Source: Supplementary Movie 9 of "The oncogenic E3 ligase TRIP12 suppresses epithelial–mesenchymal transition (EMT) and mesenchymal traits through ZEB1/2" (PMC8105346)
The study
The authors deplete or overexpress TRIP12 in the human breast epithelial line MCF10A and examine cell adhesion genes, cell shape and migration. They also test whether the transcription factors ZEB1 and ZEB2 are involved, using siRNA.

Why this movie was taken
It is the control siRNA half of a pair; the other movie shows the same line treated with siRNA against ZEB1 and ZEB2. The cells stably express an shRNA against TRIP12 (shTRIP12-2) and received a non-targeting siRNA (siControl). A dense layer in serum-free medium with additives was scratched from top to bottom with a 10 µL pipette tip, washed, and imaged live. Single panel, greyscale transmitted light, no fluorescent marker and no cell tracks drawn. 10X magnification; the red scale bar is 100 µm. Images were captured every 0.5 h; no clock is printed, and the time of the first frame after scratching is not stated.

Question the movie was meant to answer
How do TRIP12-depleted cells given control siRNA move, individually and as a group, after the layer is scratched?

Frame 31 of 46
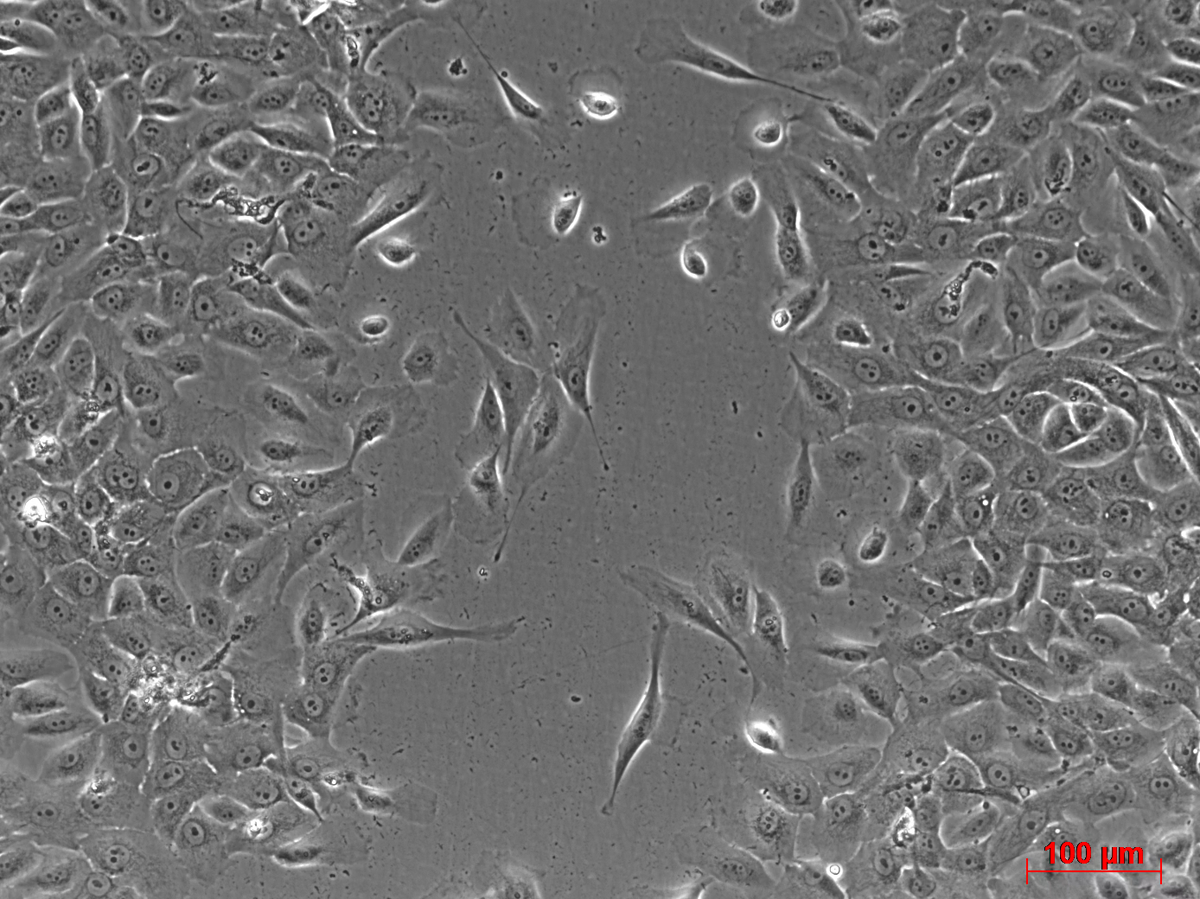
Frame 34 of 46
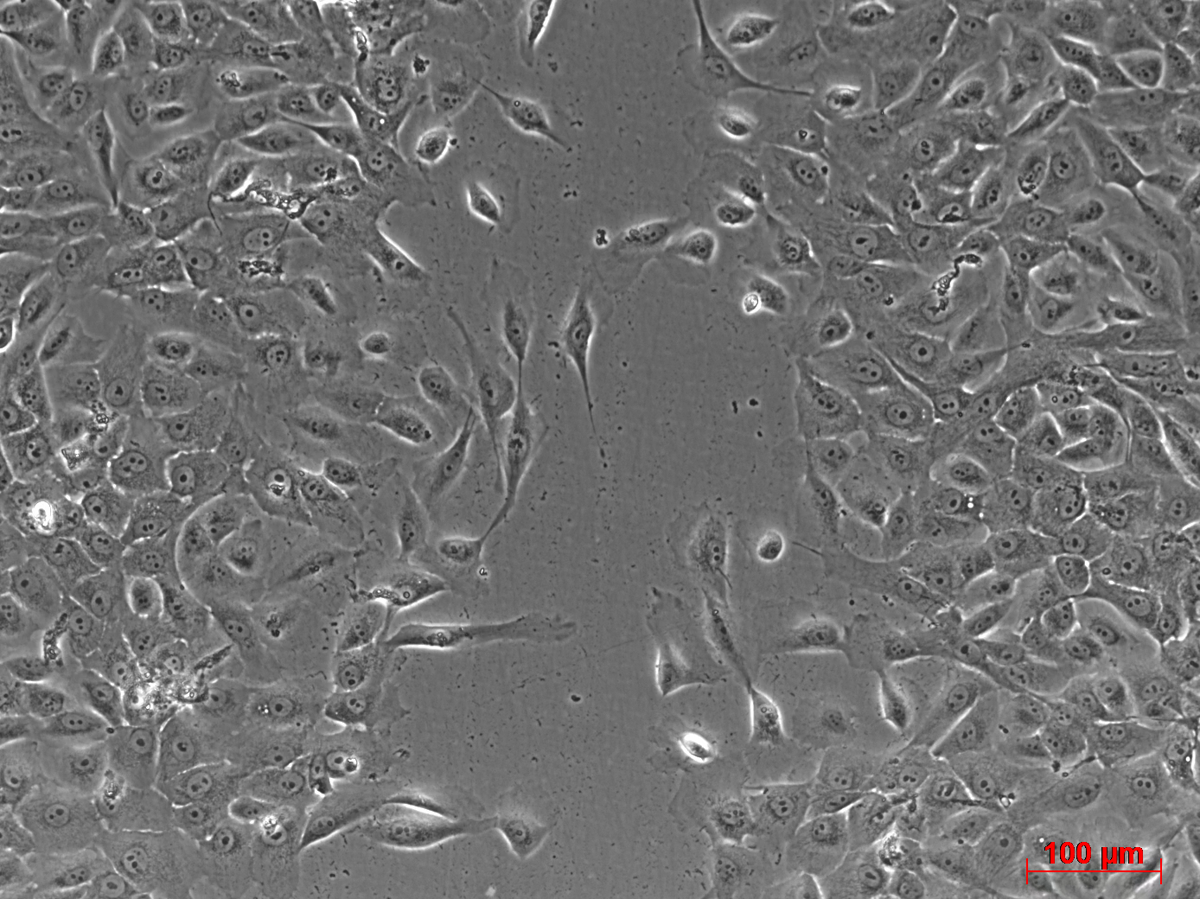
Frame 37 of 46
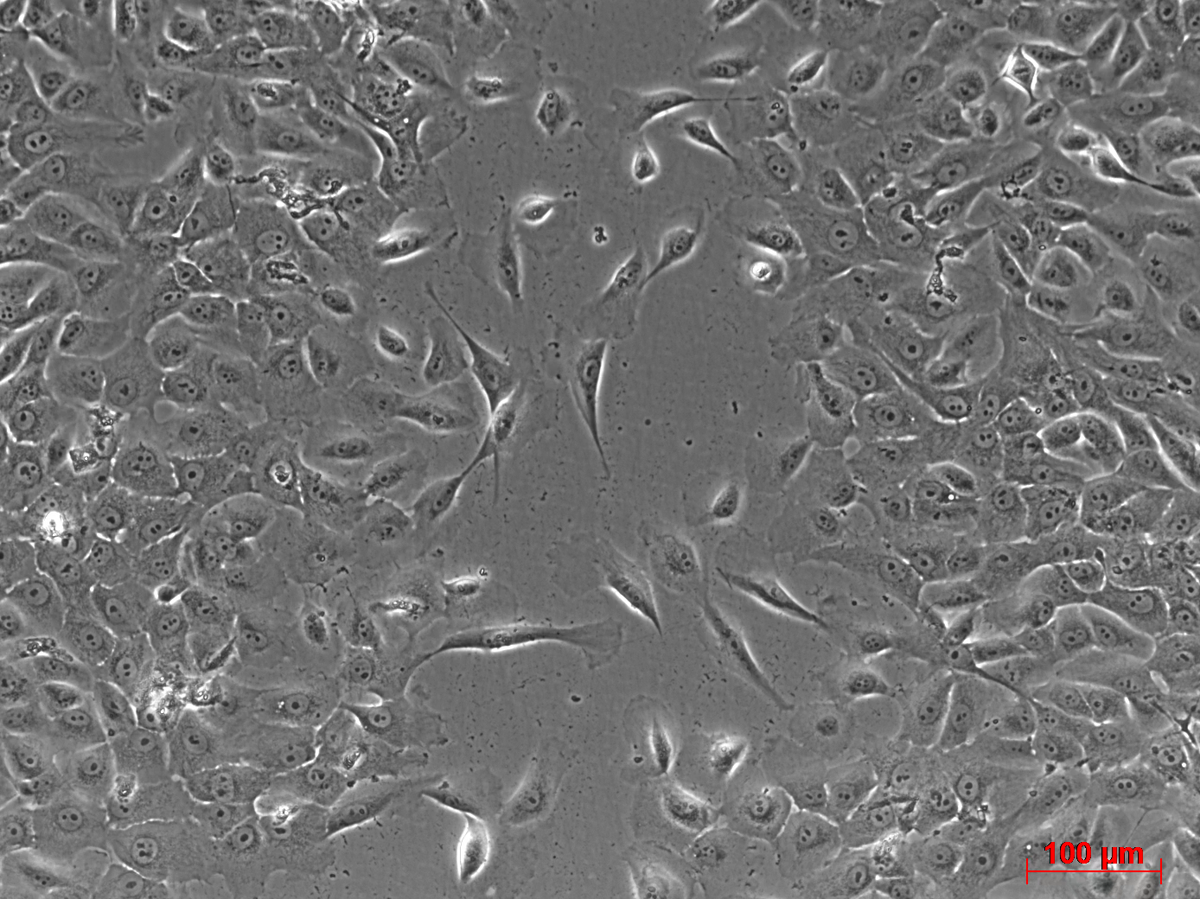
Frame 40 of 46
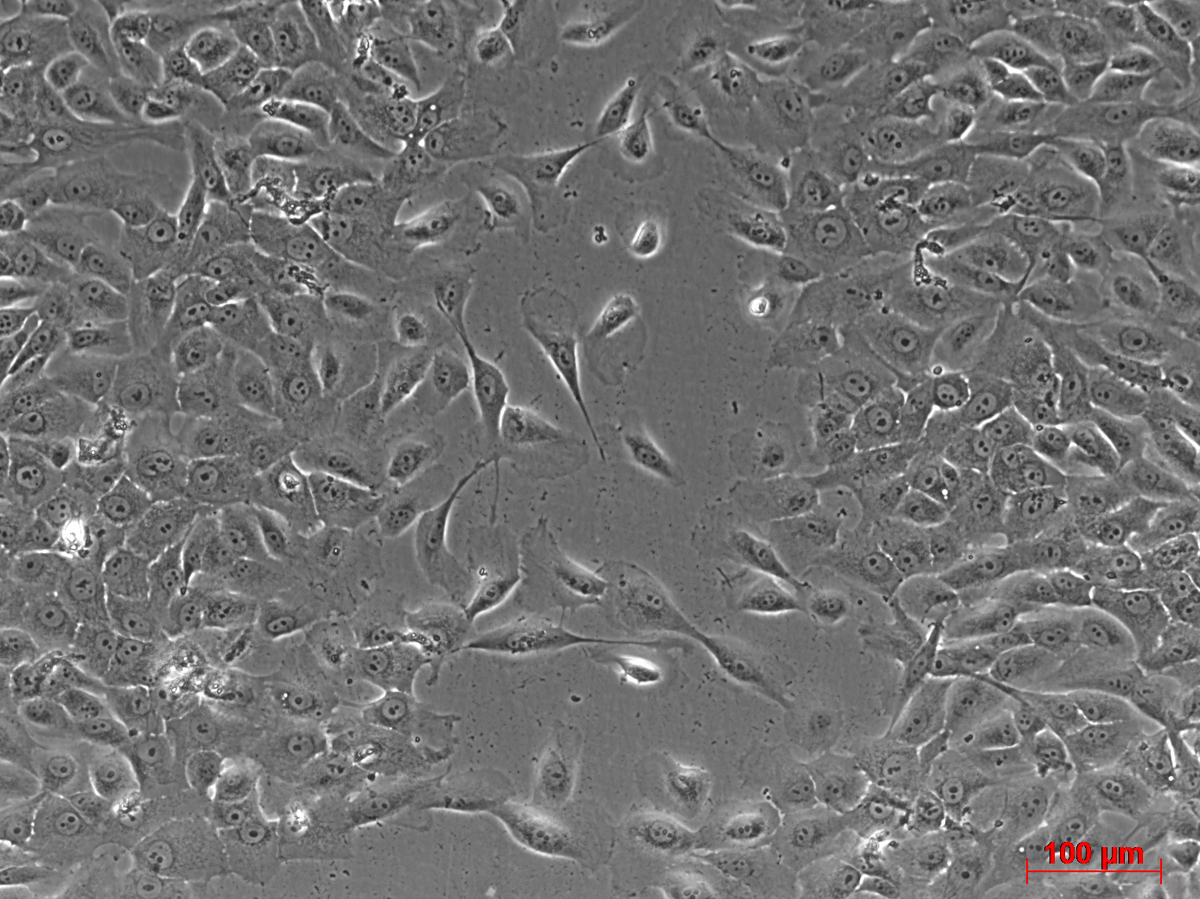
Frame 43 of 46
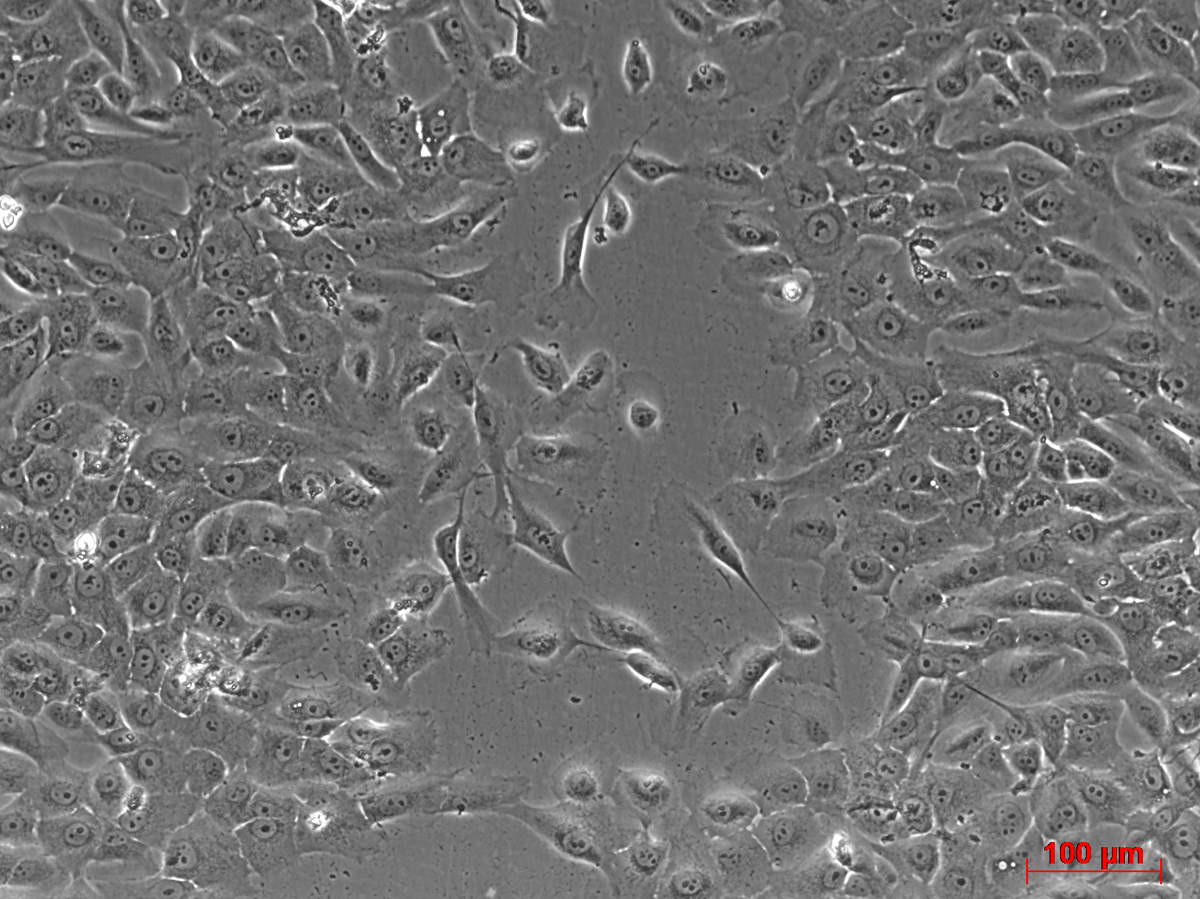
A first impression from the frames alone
A smooth arc-shaped border forms inside the left layer, encloses a few cells, and tightens over hours. Seen: by frames 31-35 a smooth, continuous bright arc separates a pocket of several cells on its wound side from tightly packed cells with beaded borders behind. Its convex side faces back into the layer. It persists through frames 37-40, becomes a clear dome around 2-3 nuclei at frame 42 (roughly 100 µm across), then shrinks by frames 44-46. It stays nearly in place while cells around it advance, and the enclosed cells change position. The notes describe only the wound edge and do not mention it. Inference: it could be the rim of cells pushing lamellae backwards over or under the layer, a tension-bearing boundary between loosely and tightly adherent cells, a small swirl, or one cell partly enclosing others. Each would mean that loose and cohesive states can sort from each other inside the sheet, not only at the wound.

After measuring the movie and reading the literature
Short-lived round cell nests inside a healing layer
Behind the edge of one scratched layer of TRIP12-depleted breast cells, four cells shared a smooth curved outer border for about two hours; its left side then gave way, one outside cell appeared to slip in, and the later dome held partly different cells.

The deciding tests, z-sections, junction, actin and myosin labels and a tension test, cannot be run on this unlabelled 10X movie. What follows is description; cause is inferred.

The arc is real. Inside the left layer, four cells share a smooth bright outer edge in four frames, 32-35. In frames 33 and 34, 11 of 11 angular bins over 100 degrees put it 42-46 µm from one centre, and an arc scan scores it 0.96-1.0 in frames 33-35 against a null of at most 0.80. Drift is negligible. It is pieced together from the rims of at least two cells in frames 29-31.

Tightening is partly right. Radius falls from about 52 to 44 µm in frames 30-34, and the top of the border goes on descending, about 18 µm from frame 33 to 46. But it is not one lasting enclosure. By eye the left side doubles and gives way in frames 36-37, although the scan still scores 0.92 and 0.88 there and the upper rim persists to about frame 39. One rounded cell then seems to enter: in frames 38-40 a nucleus lies inside, joined by a neck to a dark body outside (one event; its nucleus is not visible in frame 37). Under the frame-42 dome lie two of the four original nuclei and this newcomer. That dome scores 0.84, little above the null.

The four hand-read nuclei show a brief shared turn in frames 31-34 but no lasting rotation. One pair comes closer than a nuclear width judged by eye, suggesting overlap. Internal borders argue against one cell enclosing the rest. I favour a transient nest of loosely joined cells pressing lamellae against or beneath neighbours (58%); a tensile boundary (22%) would explain the regular shape and shrinkage equally well.

A second, clearer nest occurs in the right layer (frames 28-37). Among three other independent fields, one, siZEB1/2, has a smaller nest; in the shControl and shTRIP12 vector regions inspected I recognised none. With one field per condition, an unspecific scan and one defocused movie, no claim about TRIP12 or ZEB1/2 is possible.

The passages, Figs 3-5 and supplement legends examined do not describe it. The nearest opened papers are PMC8784505, lamellae beneath neighbours, and PMC5282066, smooth clusters at contractile interfaces. What remains is a modest description: two short-lived nests in one field, not evidence that loose and cohesive states sort.

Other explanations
1) Tension-bearing boundary (purse-string or loose/cohesive interface), about 22%. For: regular circle, radius falling in frames 30-34, top rim descending to frame 46. Against: complete in only 4 frames, gives way on the left, one apparent entry, members change. Untested: myosin, laser cut.
2) Chance alignment of cell edges, about 9%. For: the scan finds other arcs of 0.88 or more in most frames, and a longer chain (frames 33-40) in siZEB1/2 that is ordinary polygonal borders. Against: unbroken line by eye in frames 32-35, score 0.96-1.0 in 33-35.
3) Rotating swirl, about 5%. Against: 0 of 4 nuclei keep one sense of rotation over frames 31-42 (A, B and C reverse; D crosses the cluster centre, which makes its angle unreliable). A brief shared turn in frames 31-34, where all four angles fall by about 20-33 degrees, goes against my reading.
4) One cell partly enclosing others, about 5%. Against: in frames 31-33 internal borders separate the nuclei.
5) Drift, focus or splicing, about 1%.

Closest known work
Nearest opened: PMC8784505 (passages), JAM-A and cryptic lamellipodia in MDCK. Same: protrusions beneath neighbours inside a sheet, measured as cell overlap. Differs: tightly joined MDCK, mixed labels; no shared arc around several cells in the passages read.
PMC5282066 (opened, passages): contractile interfaces between differently fated cells make smooth round clusters in Drosophila discs. Same: smooth rounded outline. Differs: fixed clones with actomyosin shown, not short-lived.
PMC4514802 (abstract only): transformed cells migrate over and invade between cells of an epithelial monolayer; resembles the single entry event.
PMC9943890 (abstract only): collective rotation in T84 colonies.
Source PMC8105346: not described in the parts read.
Left as new: only the unlabelled description of short-lived multicellular smooth-edged nests in one TRIP12-depleted field (2 nests), with one apparent entry. The search was limited to PMC titles and abstracts.

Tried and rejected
The first arc scan saturated at 1.0 everywhere and was discarded. The stricter scan finds the target but is not specific: null maxima reach 0.92 (main, frame 28) and 0.88 (siZEB1/2, frame 40), and it marks ordinary polygonal borders. Chains lasting 4 or more frames: 5 main, 3 siZEB1/2, 0 shControl, 3 shTRIP12 vector; not used as a genotype result because focus and contrast differ and there is one field each. Swirl: no lasting common rotation among 4 hand-read nuclei. Sister-cell origin of the nest not excluded: frames 14-28 were viewed but lineages were not traced.

